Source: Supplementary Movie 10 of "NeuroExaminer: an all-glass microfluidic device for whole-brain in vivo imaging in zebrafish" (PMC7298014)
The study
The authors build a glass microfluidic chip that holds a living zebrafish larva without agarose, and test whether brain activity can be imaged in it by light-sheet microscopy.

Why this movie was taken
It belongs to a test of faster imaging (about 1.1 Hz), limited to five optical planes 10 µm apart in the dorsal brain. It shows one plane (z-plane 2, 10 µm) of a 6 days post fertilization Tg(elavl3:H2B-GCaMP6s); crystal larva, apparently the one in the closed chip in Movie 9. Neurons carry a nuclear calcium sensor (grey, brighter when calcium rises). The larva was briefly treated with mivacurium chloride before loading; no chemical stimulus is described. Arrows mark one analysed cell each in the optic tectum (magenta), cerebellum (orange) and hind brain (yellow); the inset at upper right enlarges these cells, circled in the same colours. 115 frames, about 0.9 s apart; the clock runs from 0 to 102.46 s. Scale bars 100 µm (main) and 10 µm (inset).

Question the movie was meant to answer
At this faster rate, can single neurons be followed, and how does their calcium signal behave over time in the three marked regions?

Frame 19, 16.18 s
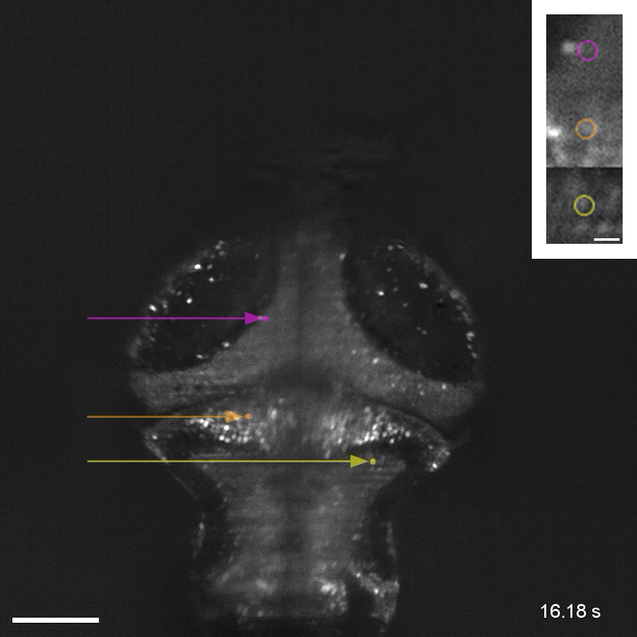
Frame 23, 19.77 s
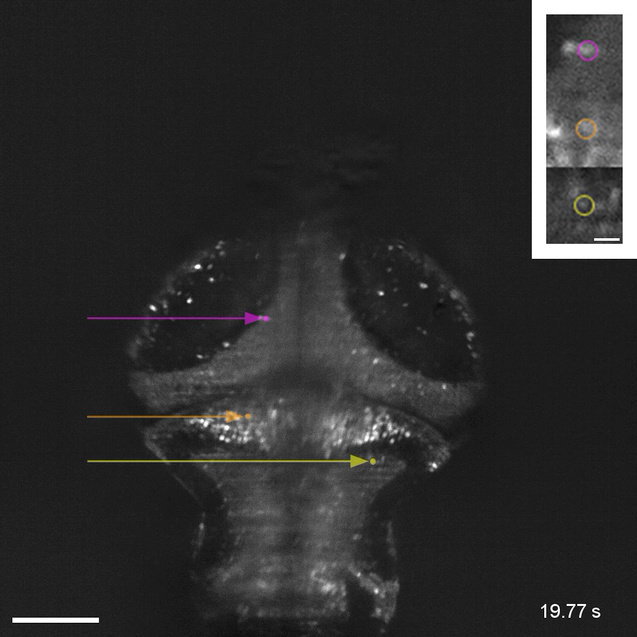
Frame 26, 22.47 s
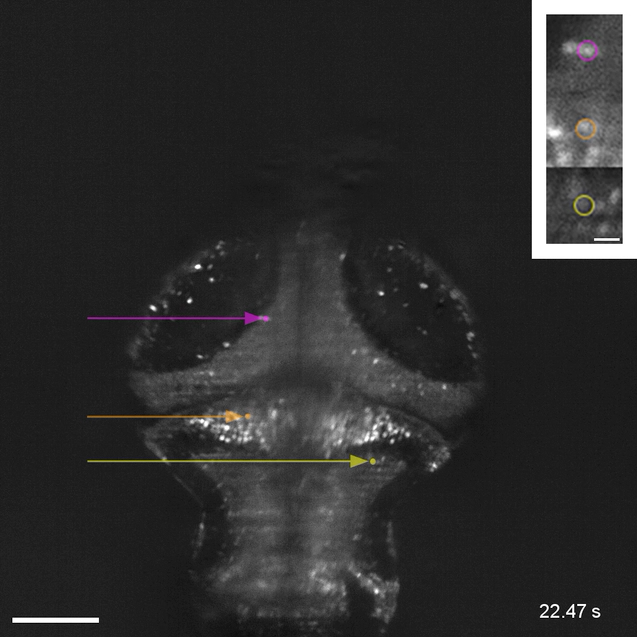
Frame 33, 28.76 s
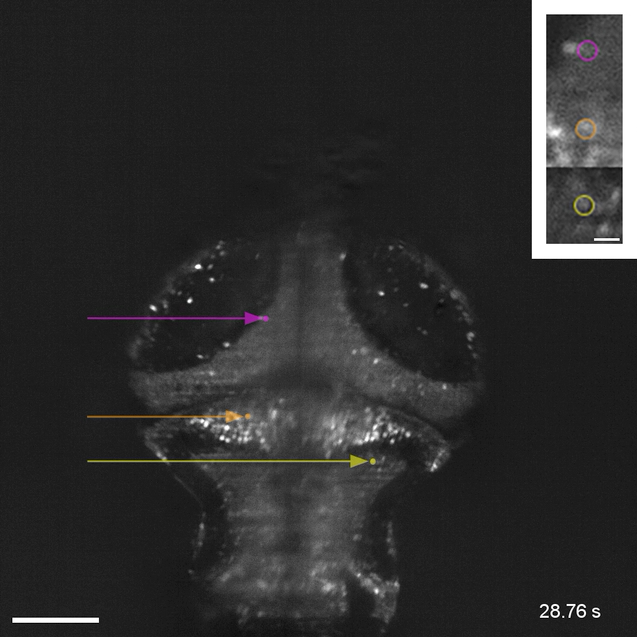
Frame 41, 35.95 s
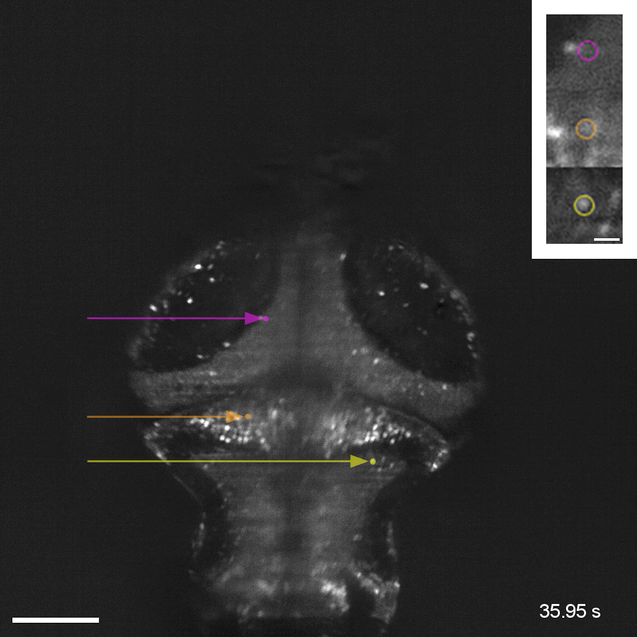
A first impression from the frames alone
Slow recurring calcium event shared by cerebellum, medial hindbrain and a tectal cell without a described stimulus. Seen: the marked cerebellar nucleus starts to rise near 17, 54 and 92 s, about 37 s apart. Many cerebellar nuclei on both sides and medial caudal hindbrain tissue rise with it, while the brightest cerebellar nuclei stay nearly steady. Established: nuclear GCaMP6s smooths firing over seconds, so plateaus this long need repeated or prolonged calcium entry, or slow clearance. Inference: a slow drive, such as a motor or arousal state or neuromodulation, recruits these cells together. A periodic external cue from the chip, its flow or the light sheet could do the same. Three cycles cannot establish a true rhythm.

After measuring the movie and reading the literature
Slow shared brain events in confined fish larvae
In one confined zebrafish larva with no described stimulus, cerebellum and midline hindbrain brightened together about every 40 seconds for at least four events before the pattern drifted apart; two other larvae also showed joint events, but faster or only sporadically, and the cause was not tested.

What drives these events could not be tested: the movies carry no motor recording, oxygen reading or calcium-insensitive marker.

The events themselves are there. In Movie 10 the marked tectal neuron rises in 3 of 3 events, and the cerebellar neuron in two plus an unfinished third, with first onsets near 17 and 55 s. Left and right cerebellum move together (r=0.95) and with the midline of the caudal hindbrain (r=0.76-0.79). Of 59 cerebellar nuclei, 45 follow. The brightest are steady only in relative terms.

Movie 10 is a stretch of the 300 s Movie 9. There the midline has eight peaks, first 36-41 s apart, then 49, then 26 and 21 s. The rostral hindbrain matches five of the eight, the left cerebellum four and the right three, fewer with stricter detection. So this is a drifting recurrence, not a clock, and the cerebellum fades from it into a slow rise. A simple red-noise test favours recurrence up to 211 s, but the null is weak, and over the whole recording the midline repeat is faint (0.17).

Imaging faults explain little. The surround is flat, and a shift model explains under 2% of the event image, against 60% for a simulated focus shift. Very small residual motion does correlate with the events.

Two other larvae also show joint cerebellar and medial hindbrain changes. In the closed chip (Movie 6) nine events came 21-38 s apart and then stopped; in the open chip (Movie 4) they were sporadic. One larva per pattern cannot blame the chip.

Some caudal hindbrain tissue falls during the events. In Movie 9 this passes a surrogate test on the left (p=0.02) but not on the right (p=0.13), and the right side is negative in only two of five planes. Movie 6 supports it in three of five planes, Movie 4 in none. This is a lead, not a result.

Attempted swimming or arousal in a confined larva is my best reading, at about even odds. Low oxygen in a chip apparently without continuous flow is a real alternative.

Supplementary Fig. 2b-d already plots the three cells, so the recurrence is in print, but not the sharing. The nearest opened paper reports a 38 s mean interval in the inferior olive of untreated larvae. The joint cerebellar-midline event is a new case of a known kind.

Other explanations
Exclusive shares with the best explanation (0.5).
1) Low oxygen or stress from static confinement, about 0.2. For: the authors' reply implies no continuous flow yet; both closed-chip recordings end with a slow cerebellar rise. Against: 2 closed and 1 open larva only, oxygen not measured, the rise not tested against slow drift, joint events also in the open chip.
2) Visceral or autonomic cycle of dorsal caudal hindbrain, about 0.1. For: position and tempo. Against: no registration, no peripheral readout.
3) Inferior-olive rhythm driving the cerebellum, about 0.1. For: mean 38 s in PMC5529444. Against: the olive is ventral and outside these planes.
4) External cue, about 0.05. For: no logs of pressure, light or vibration, and an ambient-light-like background drop at about 3 s in Movie 9. Against: flat background afterwards, drifting intervals, regions of opposite sign.
5) Left-right hindbrain oscillator, about 0.03. Against: period near 20 s and sides alternate (PMC5608914); here left and right move together.
6) Focus or motion artefact, about 0.02. Against: shift regression with positive control. For: small residual motion correlates with the events (r=-0.62, -0.39).

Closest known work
Nearest: PMC5529444 (opened, passages). Same: untreated paralysed GCaMP6s larvae, spontaneous activity in area postrema and inferior olive, mean olive interval 38 (s), n=32. Differs: passages read do not describe a joint cerebellar-midline event.
PMC4841782 (opened, passages). Same: swim-related caudal hindbrain and weak cerebellar signals. Differs: behaviour recorded; no 40 s cycle in passages read.
PMC5608914 (opened, passages). Self-oscillating hindbrain, 19.9 +/- 4.8 s, left-right antiphase. Differs: here slower and bilateral in phase.
PMC3620503 (opened, passages). Rhythmic spinal events at 0.2 Hz in a paralysed larva. Differs: faster, no cerebellar antiphase in parts read.
Ahrens et al. 2013 known only through citations. Left as new: the roughly 40 s joint cerebellar-midline event, and tentatively the caudal clusters of opposite sign.

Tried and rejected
Strict 37 s rhythm: rejected (36-49 s, then 26 and 21 s). Focus shift: rejected with positive control. Outline-area test correlated with the events (r=0.84-0.91) but was set aside because a fixed threshold also tracks brightness. Global gain: rejected by falling regions and flat background. Pixel correlation, Movie 9 plane 2: 56% above 0.5 vs circular-shift null mean 1%, maximum 9%.
Against the antiphase reading: the right caudal box is negative in only 2 of 5 planes (-0.24, -0.20, then +0.07, +0.26, +0.32), the left in 5 of 5. Lateral cerebellar boxes are near zero on the right (-0.01 to -0.07) and weak on the left (-0.31 to -0.33). Movie 6 fixed boxes: left r=-0.72, right -0.18; 20 um patches 176 px vs surrogate 95th percentile 200, 50 um 112 vs 289. Cluster r of -0.88 to -0.96 there is selected and not counted. The 16-18 s best lag is near half a cycle, so it cannot show which population leads; 'rebound' in the first version was too strong.
Also corrected: Movie 6 planes above surrogate are 10, 30 and 40 um, not 10-40; searches were nine, not ten.
Against rhythm in Movie 6: power fraction at 30-55 s only 0.27-0.35 in cerebellum and midline, with spectral peaks at 23-25 s in right cerebellum and midline.

